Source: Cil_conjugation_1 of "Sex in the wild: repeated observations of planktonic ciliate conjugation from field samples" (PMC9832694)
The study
The authors collected seawater in the Cretan Sea (Eastern Mediterranean), at Heraklion port and a coastal station, in 2019 and 2020, and looked for ciliates in conjugation, the sexual phase in which two cells unite as a mating pair and exchange genetic material.

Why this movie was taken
Most likely it belongs to the live recording of a Strombidinopsis sp. mating pair from the September 2019 port sample, isolated in a petri dish and filmed under a Zeiss stereoscope at 40× magnification. The species and sampling date of this particular file are not confirmed. Single panel, apparently transmitted light; no fluorescent marker is described. There are no labels, clock or scale bar in the frames shown; frame interval and playback speed are not given. About half of the 901 frames are duplicates. The paper does not identify the other objects in view.

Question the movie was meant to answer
How do the cells of a live mating pair look and behave over the period of observation?

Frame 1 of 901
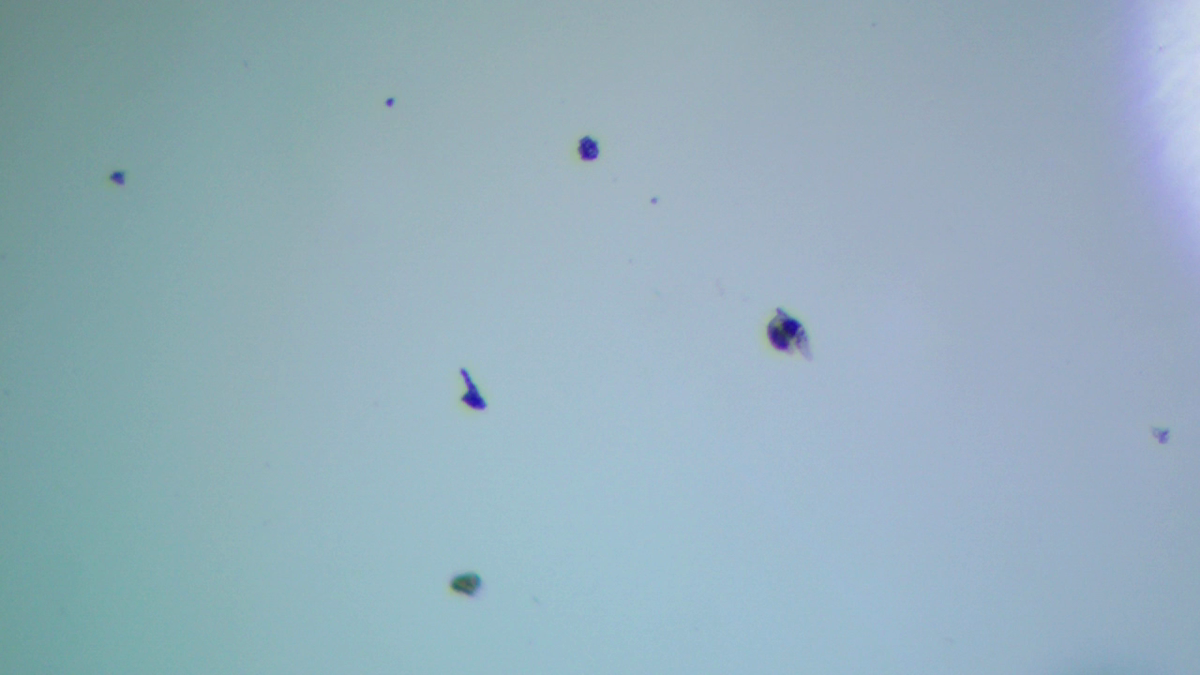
The system is probably a pair of planktonic ciliates, likely *Strombidinopsis*, joined for sex in a dish of seawater. Each ciliate is a single cell that normally swims and feeds with a crown of membranelles, cilia fused into beating plates, around its mouth end. It keeps two kinds of nuclei: a macronucleus that runs daily physiology and micronuclei that act as the germline. In well-studied ciliates, conjugating partners fuse locally, their micronuclei undergo meiosis, and each passes a haploid nucleus to the other, so genomes are reshuffled without adding cells. None of that can be seen at this magnification; the movie can only test how a living pair holds together and moves.

The best candidate for the pair is the compact body in the close-up, where two dense masses lie side by side, separated by a paler cleft, as expected of two cells united along part of their surfaces. Dense cytoplasm, perhaps with food vacuoles, probably absorbs and scatters the light. The pale, tapering extensions could be membranelles or thin cell ends, though motion blur could also produce them. The other particles may be plankton or detritus. One still frame cannot establish swimming, or exclude a single organism with two dark regions.

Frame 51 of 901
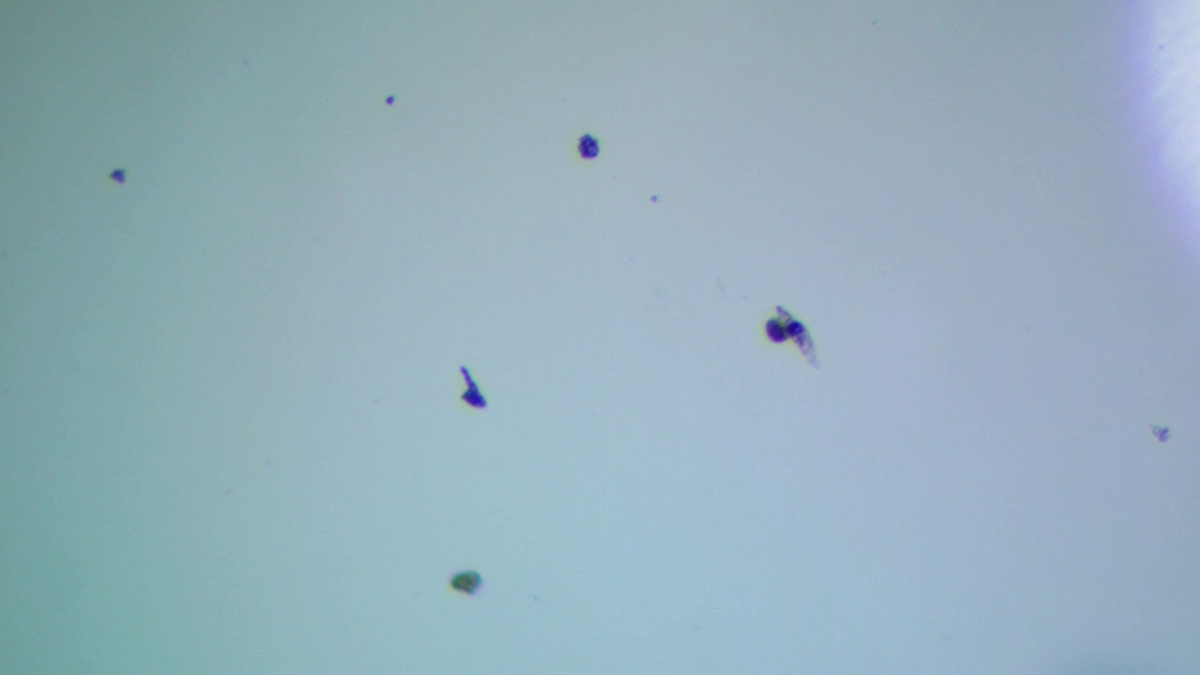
The candidate pair stays joined and slowly turns in place, so its parts move together instead of separating. The change builds gradually: one dense mass becomes more compact and oval as its pale free edge is lost, while the other now sits partway along a longer, tapered, translucent body. A body tilting out of the image plane would foreshorten one partner and expose the length of the other. Neighbouring particles show only a slight shared drift, so the turn belongs to the pair. Weak or opposed ciliary beating could cause it, but no cilia are resolved, and a passive roll in a local current is also possible.

A short dark projection beside the junction keeps its place among the neighbouring particles while both cells turn. It may therefore be a separate speck, or a point of attachment, rather than part of either cell.

The pale taper persists with a clear outline, so motion blur is now an unlikely explanation for it. It could be thin cytoplasm, or a clear casing such as a tintinnid lorica, which would argue against *Strombidinopsis*, a naked ciliate. The frames do not decide this, or prove conjugation.

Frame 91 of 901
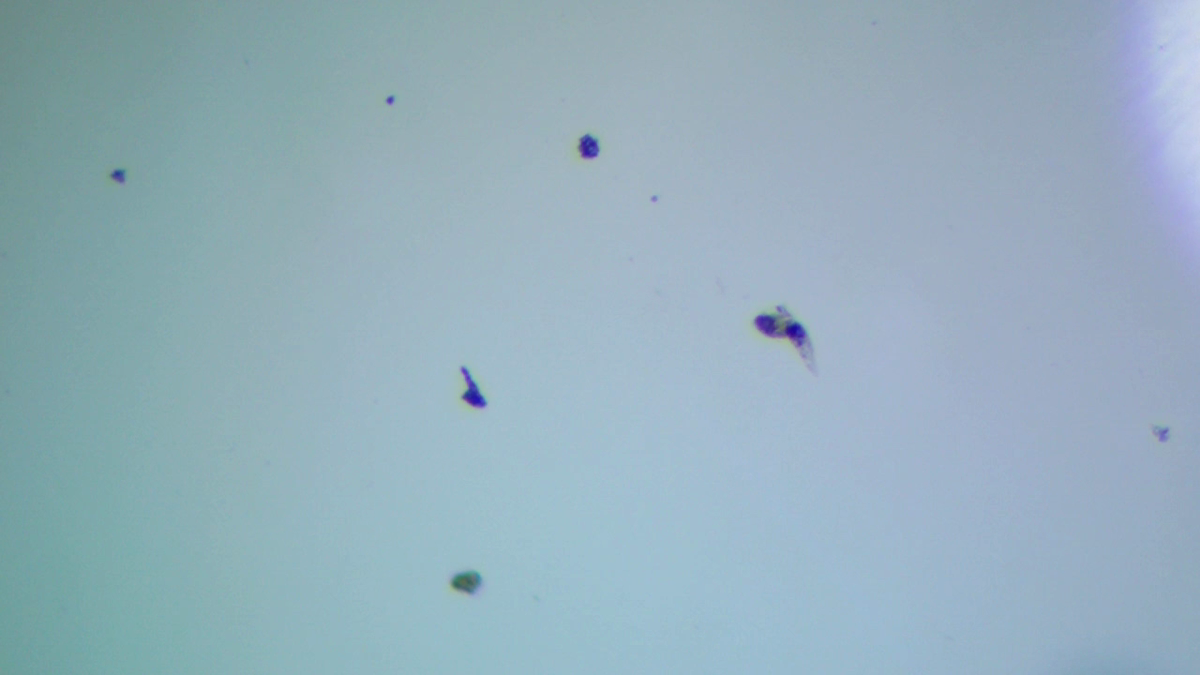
The candidate pair stays attached while one partner swings outward, so the junction holds as the two bodies change their apparent angle. The rounded partner lengthens steadily into an oval reaching away from its mate, mostly in the later part of the interval, and a paler bridge now spans the former cleft. The tapered partner tilts only slightly. A roll about the tapered body's long axis could bring the other cell from end-on into side view; bending at a flexible junction would look similar. True elongation of the cell is possible, but not needed.

The pale bridge could be joined cytoplasm or the cells' oral ends, where many ciliates unite, but membranelles and membrane fusion are unresolved. Neighbouring particles stay still, but if they have settled on the dish they say little about the water above it, so ciliary beating and a local current both remain possible drives. The clear taper still leaves the cells' identity open.

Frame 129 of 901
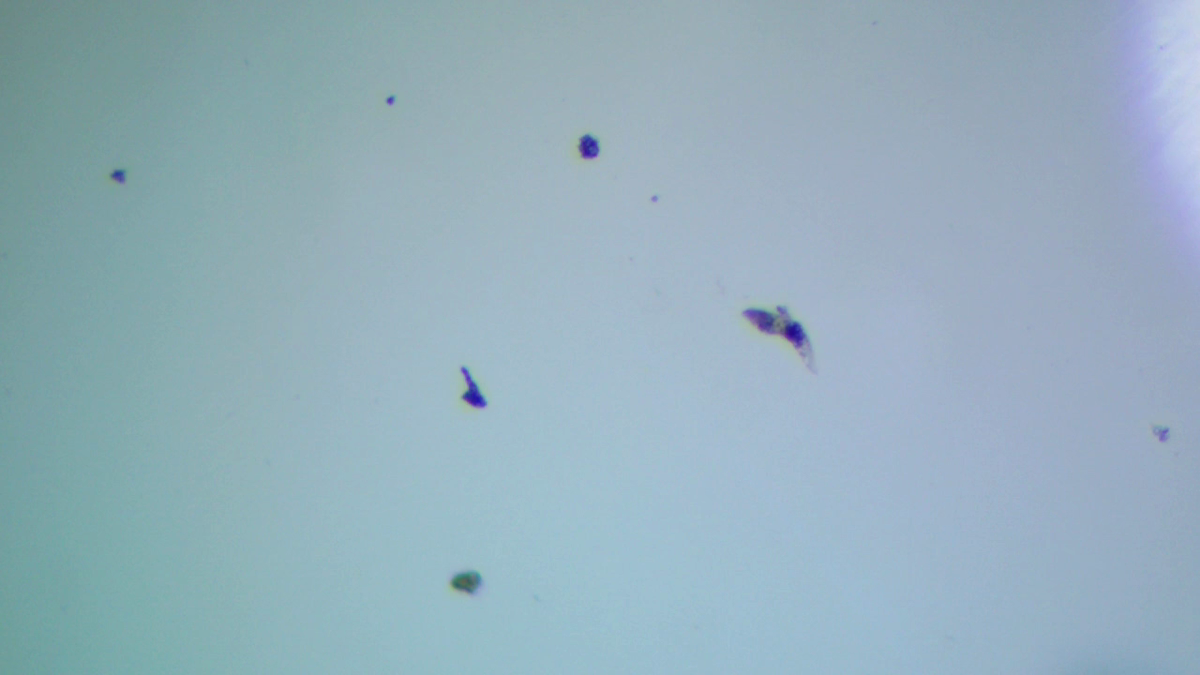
The candidate pair stays joined, and the outer partner now shows nearly its full shape: a cone that narrows to a point away from its mate. Its rounded end draws out gradually into this tip, without a jerk, and its dense interior becomes paler as it lengthens. A cell tilting from end-on to side view would do both, because light then crosses less cytoplasm, though real stretching is not excluded. The other partner's long axis turns by only about 10°, so most of the motion is one cell swinging about the junction rather than a turn of the whole pair. Weak ciliary beating is a likely drive, but a local current is not excluded.

The two bodies now look like similar cones meeting at their broad ends, which strengthens the two-cell reading over one organism with two dark regions. Many planktonic ciliates carry the mouth at the broad end, so an oral-end union is plausible. The short dark projection has not moved in the dish since the first frame, although one cell has swung past it, so it is more likely a separate speck or attachment than membranelles. The outer cone is fairly dense almost to its tip, giving no clear sign of an empty lorica there; the other's clear taper remains unexplained.

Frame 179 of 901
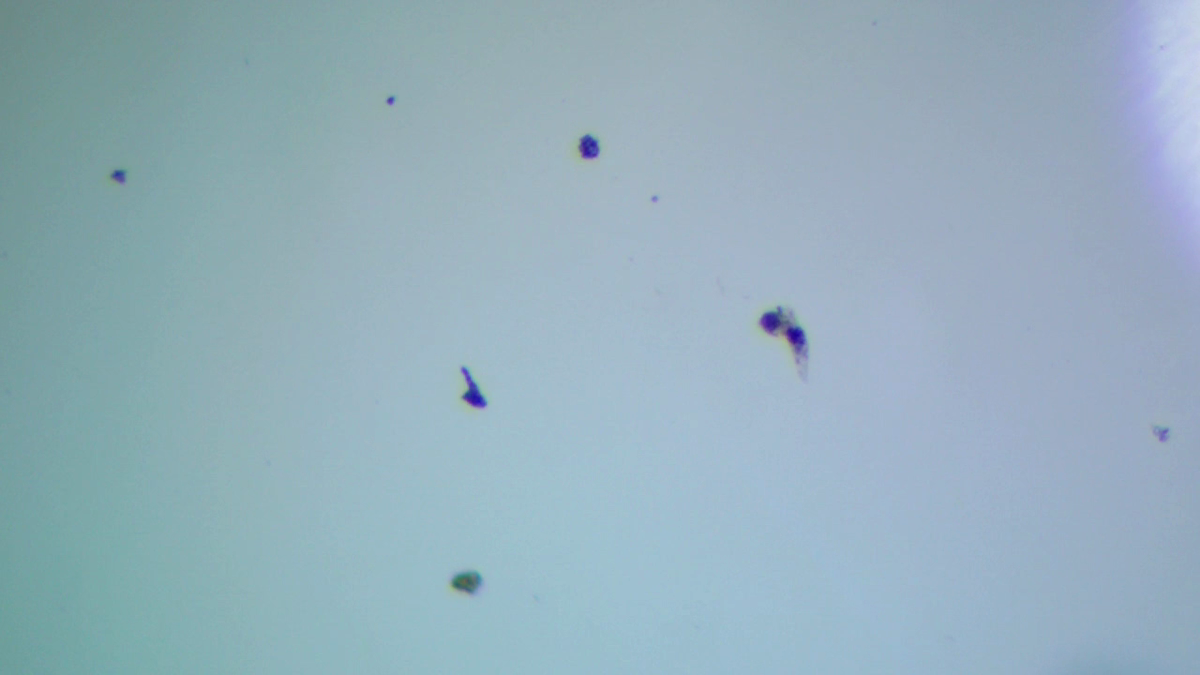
The candidate pair stays joined, and the outer partner swings back from side view towards end-on. Its cone shortens steadily, by about a third, from the pointed end until it looks round and denser, with no sudden jerk. A contracting cell could also round up and darken, but at constant volume it should grow about a fifth wider. This one widens by less than a tenth, so foreshortening is more likely, with light now crossing more of its cytoplasm. The return to a rounded outline also weakens the idea that it truly elongated earlier.

The other partner keeps its length while its clear, tapered end swings slightly towards its mate. The pair hardly travels, as expected if two held cells beat weakly or against each other, or if something tethers them to the dish. The frames cannot tell a continuing roll from rocking back.

A pale fringe now stands out at the tapered partner's broad end, beside the dark projection, which still has not moved. The fringe could be membranelles around the joined oral ends, or clear material between the cells, but individual cilia remain unresolved.

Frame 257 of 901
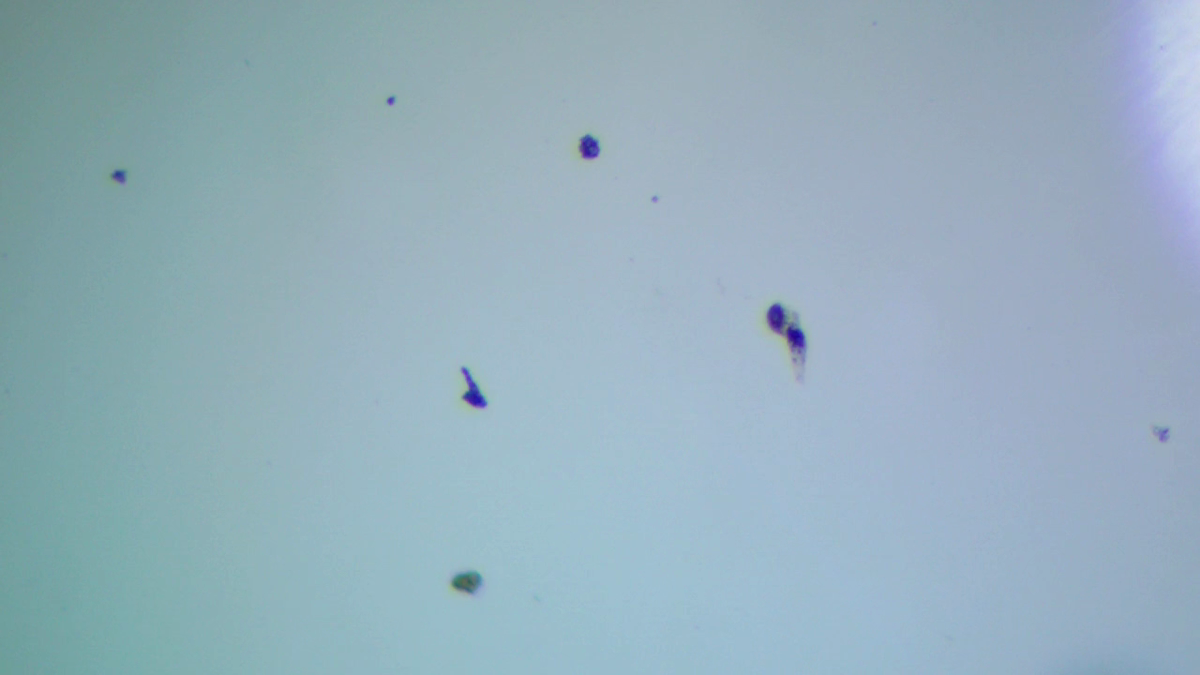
The candidate pair stays joined and keeps turning on the spot, and the outer partner changes from a round to an oval outline. It looks round through the first half of the interval, then lengthens smoothly, so its long axis comes to lie nearly in line with its mate's. A tilt from end-on towards side view explains this best. Unlike the earlier cone, though, this oval stays dense and shows no point, so the cell is probably only partly turned, or seen from another side. The repeated change without net stretching or travel still fits weak ciliary beating on a held pair.

The dark projection at the junction disappears as the oval swings across its position, so it is more likely covered than retracted. The paler one remains at the other partner's broad end, opposite its taper, where membranelles would be expected, but no cilia are resolved. That taper now shows dark specks along its length, suggesting thin, granular cytoplasm and weakening the empty-lorica idea.

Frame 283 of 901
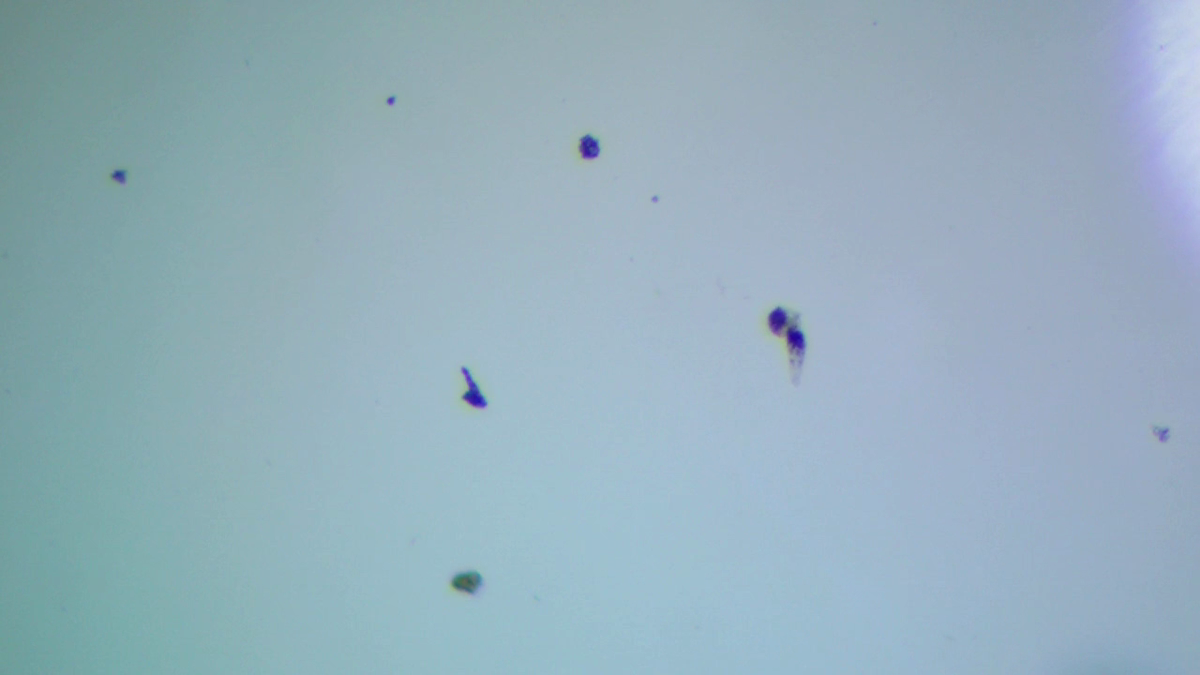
The candidate pair stays joined and makes another small, smooth turn, with the outer partner tilting back towards end-on. Its oval shortens gradually, mostly in the second half of the interval, without clear widening, so foreshortening again explains the change better than contraction. As the cell shortens, a slight dark peak shows at its far edge. It lies exactly where the dark projection was covered earlier, so this is probably the same fixed speck coming back into view, not the cell's tip.

The other partner keeps its length while its thin end swings a little towards its mate's side. Because both cells shift together, the whole pair is probably tilting, although some bending at the junction remains possible. The pair hardly travels, as expected if weak ciliary beating turns the joined cells without giving net thrust, or if they are tethered.

The dark specks stay within the taper as it swings, which supports granules or small vacuoles in thin cytoplasm, though particles inside a clear casing would also move with it. The pale fringe beside the junction also persists, still without resolved cilia.

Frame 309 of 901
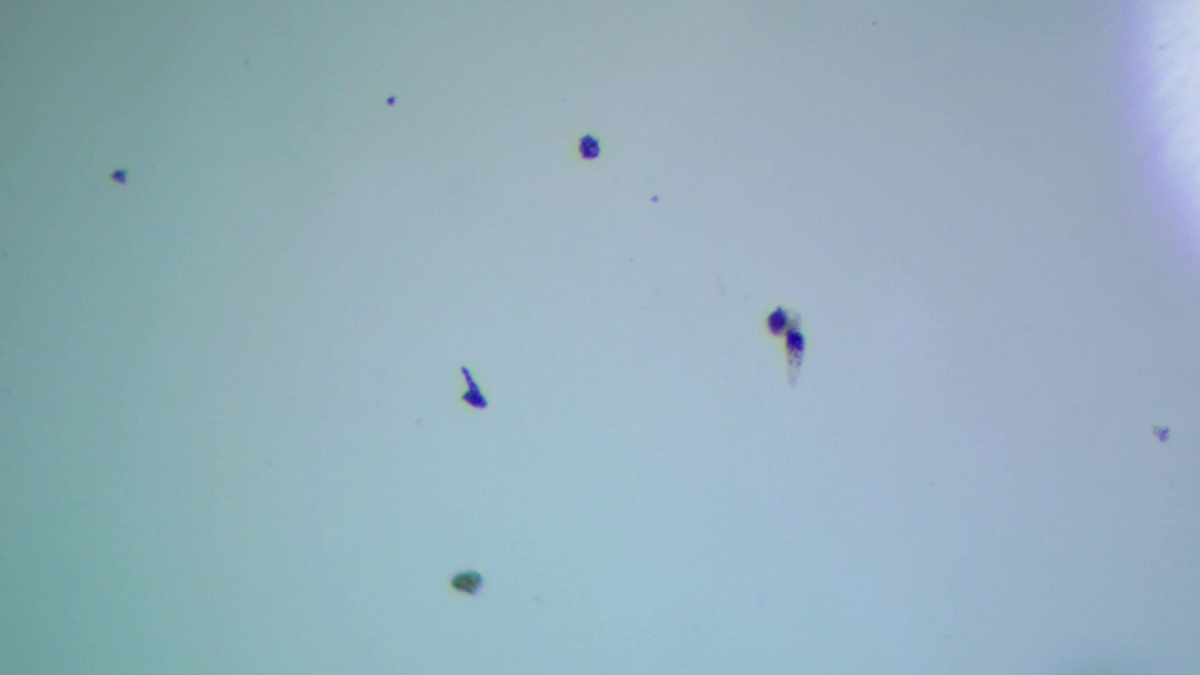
The candidate pair stays joined and makes another slow, small turn, and the outer partner comes still closer to end-on. Its outline rounds up gradually without clear widening, which again fits foreshortening better than contraction. The peak at its far edge sharpens into a narrow knob, but the knob keeps the same place in the dish as the dark projection of the opening frames. The cell is therefore probably uncovering a separate, fixed speck as it tilts, rather than putting out a structure of its own. A strand or debris anchored there could help to hold the pair in place, but no link to either cell is clear.

The other partner keeps its length as its thin end swings slightly further towards its mate's side, continuing the earlier tilt. That end now looks rounder than the sharp point of the early frames, which may be a slow change in the cell or only a change in tilt or focus. Its dark specks lie mainly near the dense cytoplasm, leaving the end paler. Rolling of the cell could shift their apparent positions, so this does not show that granules moved. The pair still gains no distance and shows no sign of separating.

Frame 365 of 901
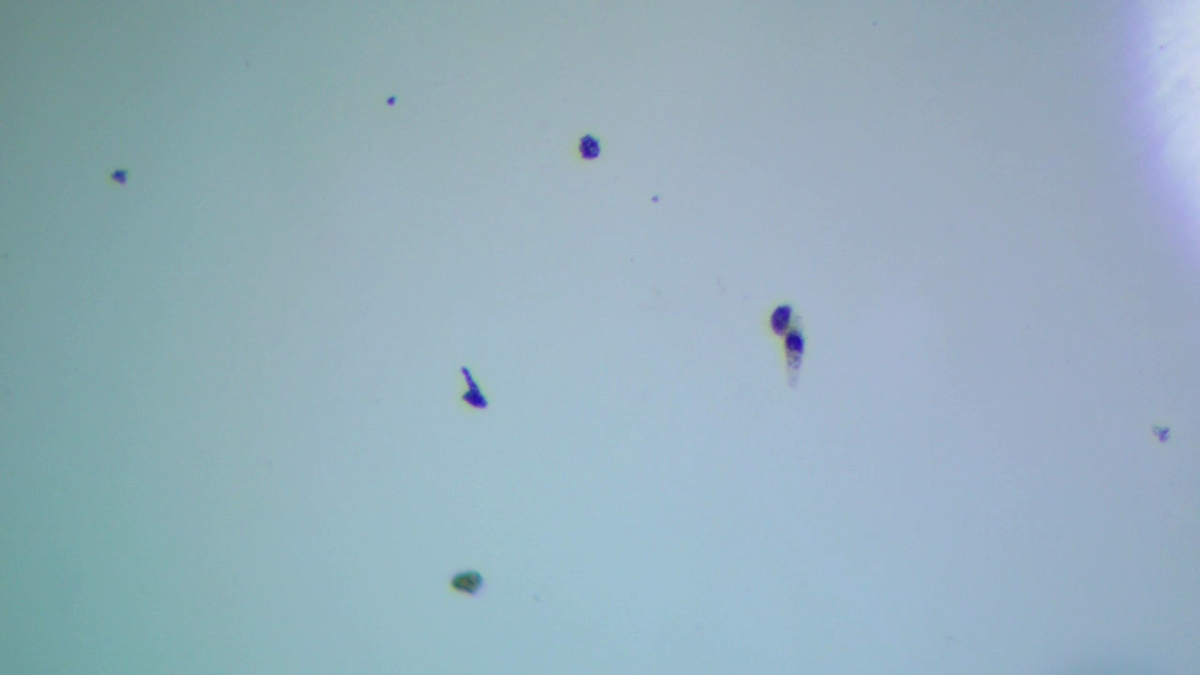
The candidate pair stays joined and begins another turn, with the outer partner swinging from near end-on back towards side view. It remains round through most of the interval, then lengthens into an oval late on, and its dense interior becomes paler and mottled, as expected when light crosses less cytoplasm. The late change need not mean that ciliary beating stopped and restarted, because a cell near end-on changes outline little even if it turns steadily. Its free end now points almost directly away from its mate's taper, so the two cells lie nearly end to end.

The knob vanishes as the oval extends over its position, just as the dark projection did earlier. This is expected of a fixed speck that the cell covers as it swings.

The other partner keeps its length and direction while its specks shift into a band below the dense cytoplasm. A roll about its own long axis could rearrange the specks; granule movement is not excluded. Because its axis stays still while its mate swings, the outer cell probably hinges at the junction rather than being carried by a turn of the whole pair.

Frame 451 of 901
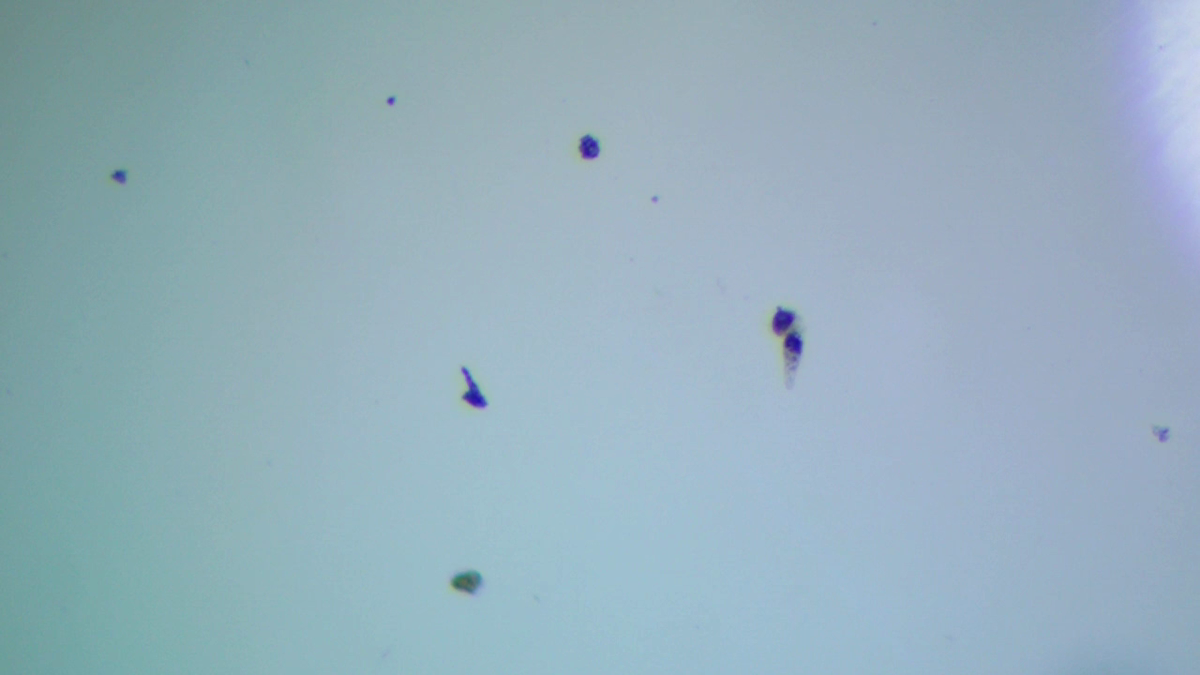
The candidate pair stays joined, and the outer partner completes a swing, lengthening further at first and then tilting back towards end-on. Its oval is longest early in the interval, then shortens smoothly by about a fifth with little widening, which again fits foreshortening better than contraction. It ends with a compact, angular outline whose free corner leans to the other side of its mate's long axis, so the cell has swung sideways as well as nodding in and out of view. The knob re-emerges as the oval shortens, still at the same place in the dish, as expected of a fixed speck uncovered by the moving cell.

The tapered partner swings its thin end only slightly while its specks spread along the taper, and the fringe near the junction becomes less distinct. A small roll about its own axis would explain this. The outer cell's larger swing about a nearly still mate points to a flexible junction. Weak ciliary beating of the outer cell is a likely drive, although no cilia are resolved.

